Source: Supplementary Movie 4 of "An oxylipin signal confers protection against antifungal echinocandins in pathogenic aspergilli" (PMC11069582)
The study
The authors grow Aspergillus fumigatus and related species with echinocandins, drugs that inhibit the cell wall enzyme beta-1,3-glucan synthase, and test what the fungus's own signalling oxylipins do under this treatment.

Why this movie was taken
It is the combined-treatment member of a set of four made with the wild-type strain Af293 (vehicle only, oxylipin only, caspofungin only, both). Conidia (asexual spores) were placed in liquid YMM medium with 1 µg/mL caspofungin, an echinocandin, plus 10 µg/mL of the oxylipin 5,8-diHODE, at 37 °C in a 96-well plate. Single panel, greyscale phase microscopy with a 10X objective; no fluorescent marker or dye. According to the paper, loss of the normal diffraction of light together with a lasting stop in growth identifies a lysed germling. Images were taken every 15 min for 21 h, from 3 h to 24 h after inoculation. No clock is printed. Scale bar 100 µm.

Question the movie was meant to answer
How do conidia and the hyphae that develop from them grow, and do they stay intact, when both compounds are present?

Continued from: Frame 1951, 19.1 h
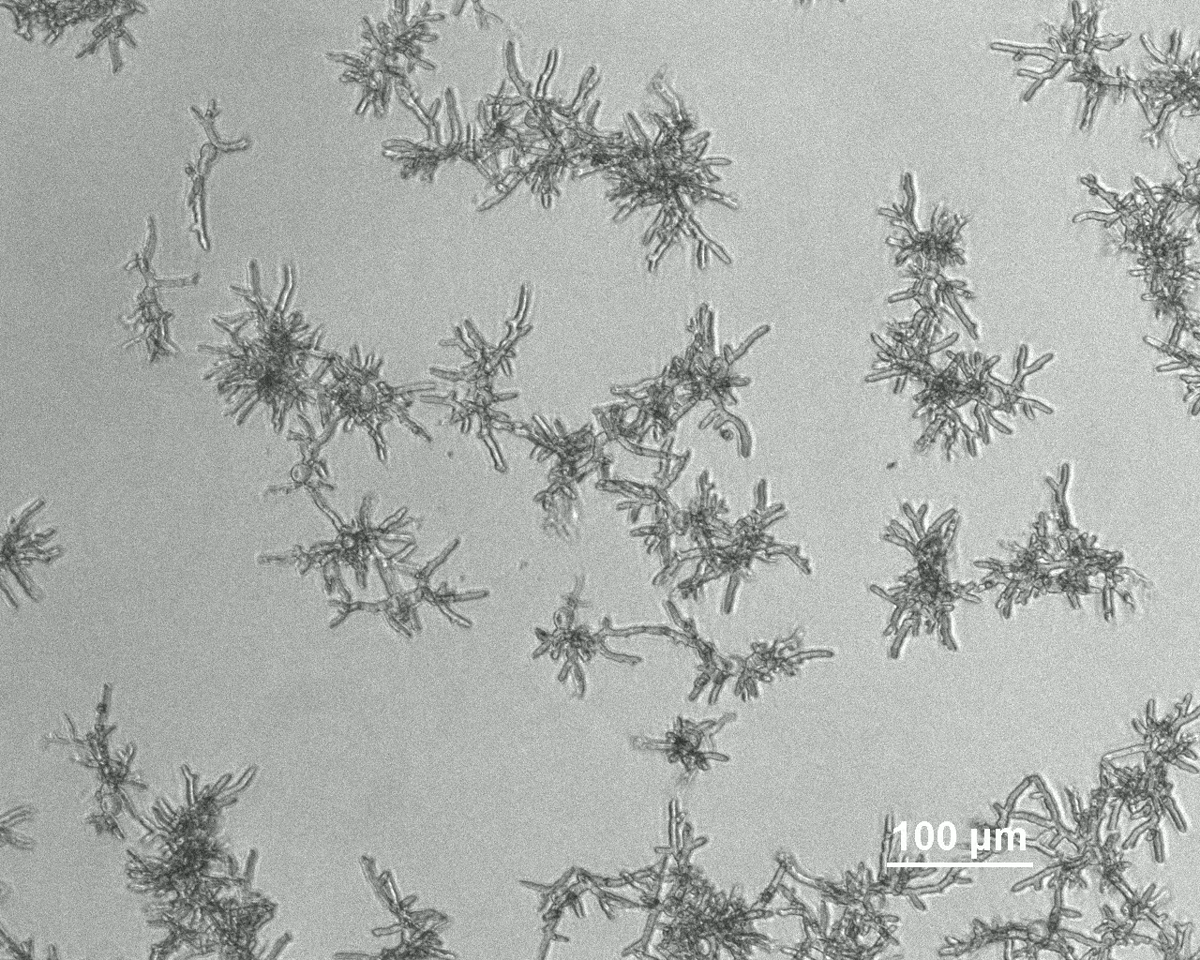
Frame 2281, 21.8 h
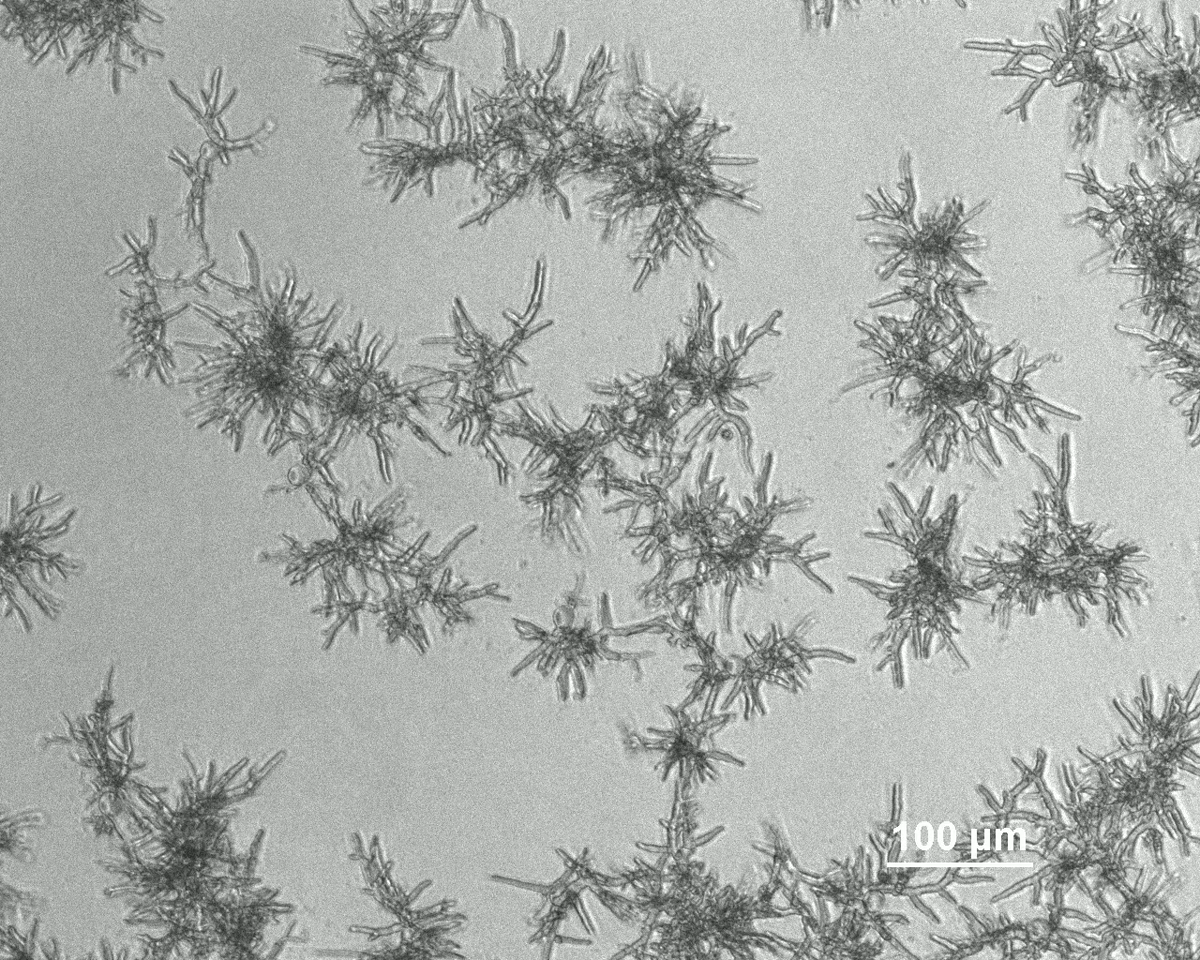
The microcolonies still have enough intact wall and turgor to grow, even as individual branches fail. Marginal tips advance roughly 10-20 µm in 2.7 h, very slow for *A. fumigatus*, while new apices keep thickening the interiors and the sparse germling forks further.

Branch loss is now commoner, with about ten arms failing in this interval. The clearest is a forked arm on one large colony that is well contrasted in one image and a pale ghost with a wisp at its tip in the next, near 19.3 h; a branch in another colony empties in the same 15 min. The first stays pale, while an adjacent branch extends about 15 µm afterwards. The sparse germling's lower hypha collapses near 19.9 h to a thin thread, and a neighbour's forked arm reaches it by about 20.5 h; side branches then grow from the stump above. A curved hypha lengthens about 10 µm, then pales and narrows along its outer half near 21.4 h, wrapped loosely around the conidium that had arrested at emergence. Three more arms fade between the last two images. Narrowing fits lost turgor, and abrupt paling fits a burst apex emptying its compartment, with a plugged septum probably protecting the rest. The sparse germling's pale, bulbous tip, clear by about 21.4 h, may be another failing wall. Lysis thus prunes colonies rather than killing them, though this movie cannot assign the oxylipin's share.

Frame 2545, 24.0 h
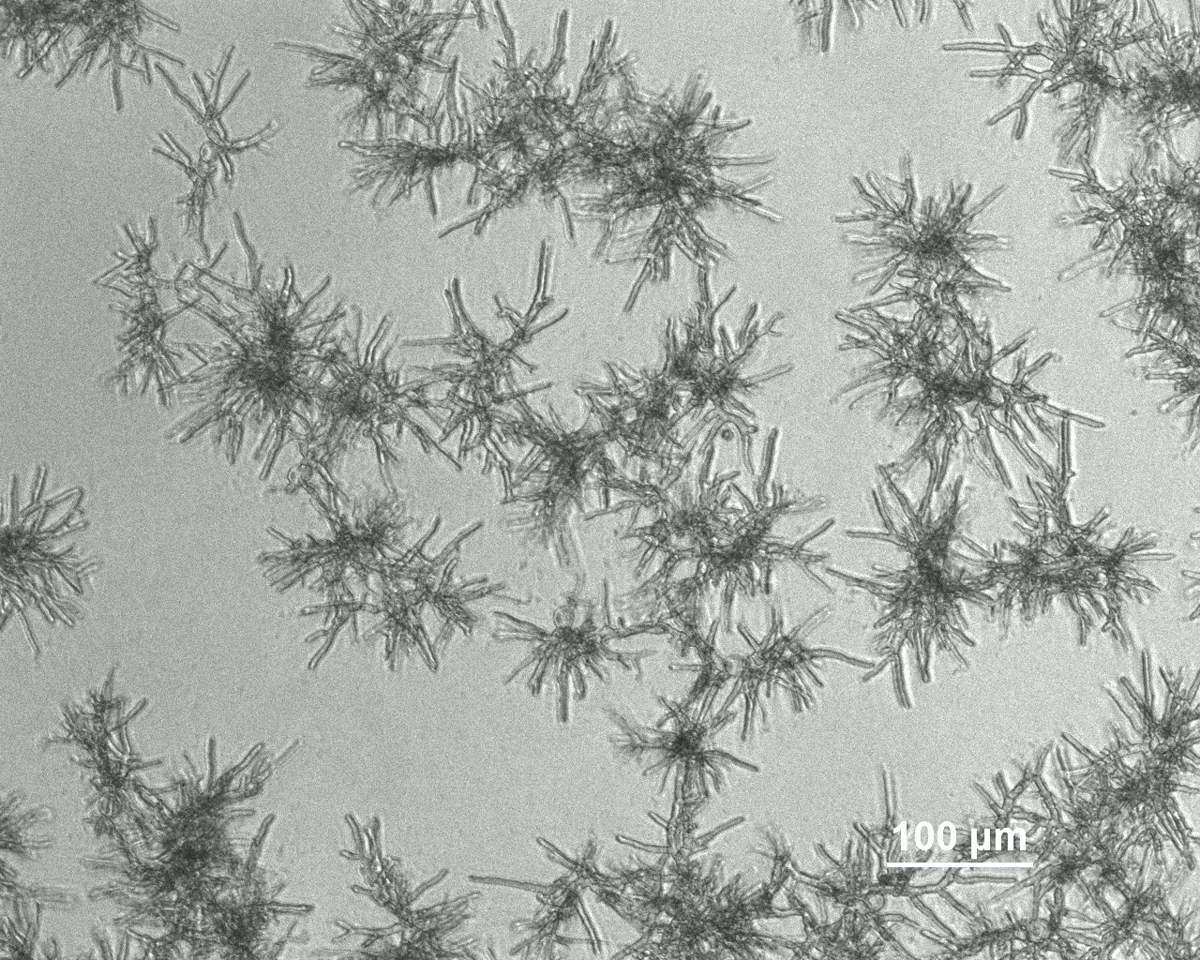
The microcolonies are still growing at 24 h, so the surviving compartments keep enough turgor and wall synthesis to extend. Margins advance roughly 10-20 µm in 2.2 h, and several outer branches run longer and straighter before forking, perhaps because chitin-reinforced apices have become somewhat more stable. Interiors continue to fill with branches. A hypha from one small colony reaches the lower arm of its neighbour by about 23.3 h, with no sign of fusion.

Failure remains local. A forked arm fades near 22.1 h, and near 23.1 h three separate hyphae fail between the same two images. One, an upright hypha on the second damaged germling, stays dark and lengthens until about 22.9 h, then becomes pale and much thinner by 23.3 h and stays so. Another leaves an empty outline below a stump that keeps its contrast. Sudden paling with narrowing after active growth fits lysis and loss of turgor. The sparse germling's bulbous tip stays pale while its other arms lengthen, again consistent with septal isolation.

Under both compounds, then, the fungus germinates and survives as stunted, hyperbranched colonies with scattered lysis. Comparison with the single-treatment movies is needed to tell whether 5,8-diHODE worsens or protects against the caspofungin damage.

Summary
*A. fumigatus* conidia first swell evenly, then concentrate wall building at tips, where caspofungin-blocked glucan synthesis should matter most. Rounded spores widened to about 7 µm by 5.7 h, and between about 7.5 and 8.4 h a third to a half broke symmetry. Nearly all viable-looking spores had germinated by 11.2 h. Tips multiplied steadily from about 10.3 h: half the germlings carried three or more at 12.0 h and three-quarters at 13.0 h, giving antler-like germlings at 13.9 h, bushy microcolonies at 16.6-19.1 h and dense, touching colonies at 24 h. Margins advanced only about 10-20 µm per 2-3 h late on. New apices probably form because glucan-poor tips cannot hold dominance, with chitin and residual glucan holding the wall against turgor.

Failure was scattered and abrupt, usually within one 15 min step. One conidium collapsed as it first polarised, near 10.3 h. Two arms of one germling emptied at 13.6-13.9 h, a 40 µm arm near 15.9 h, arms in two colonies near 19.3 h, and three hyphae near 23.1 h; losses became commoner as apices multiplied, with about ten between 19.1 and 21.8 h. Several failed hyphae also narrowed, which fits lost turgor.

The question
With both compounds present, conidia swell, germinate and grow into stunted, hyperbranched colonies. Most hyphae keep their contrast and extend through 24 h, while individual branches pale and stop, consistent with local lysis. The 8.4, 13.9, 19.1 and 24 h frames show this course, and the losses near 19.3 h are the clearest failure.

The companion movies help with the cause. 5,8-diHODE alone gives long, spreading hyphae, and caspofungin alone gives compact bushes, so the stunting comes mainly from caspofungin. With caspofungin alone, at least a dozen of some sixty germlings empty completely between about 10 and 14 h, many with a cloud at a tip, and never regrow. Here, among about 45 spores and germlings, only the one collapsed conidium is lost outright. This suggests the oxylipin protects germlings from whole-cell lysis, but it is one field per treatment, with different densities and focus and no viability dye; crowding also hides tips inside late colonies. In related work from the same research field, 5,8-diHODE and the factor ZfpA protect against echinocandin tip lysis (PMC13321839). Replicate counts would be needed to settle it.

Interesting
1. Damaged germlings recover. The germling whose two arms emptied by 13.9 h is a compact star at 19.1 h and a spreading colony about 100 µm across at 24 h. Septal sealing probably lets living compartments rebranch; branching behind lysed tips is known under caspofungin (PMC12884456). I am fairly sure of the regrowth, less of the mechanism. Test: propidium iodide imaging in wild type and a Woronin body mutant (Δ*hexA*).

2. Outer branches look longer and straighter at 24 h than at 19.1 h. Tips may adapt through chitin, or the drug or oxylipin may be depleted. Confidence is moderate. Test: measure tip speed and branch spacing, stain chitin and glucan, and replenish each compound late.

3. Late germlings stay sparse yet follow the same sequence. The smallest starts from a body barely enlarged at 8.4 h, elongates, and is branched at its spore end by 16.6 h. Branching may depend on hyphal age or size rather than exposure time. Confidence is low, with few cells. Test: track many single spores and add the compounds at staggered times.

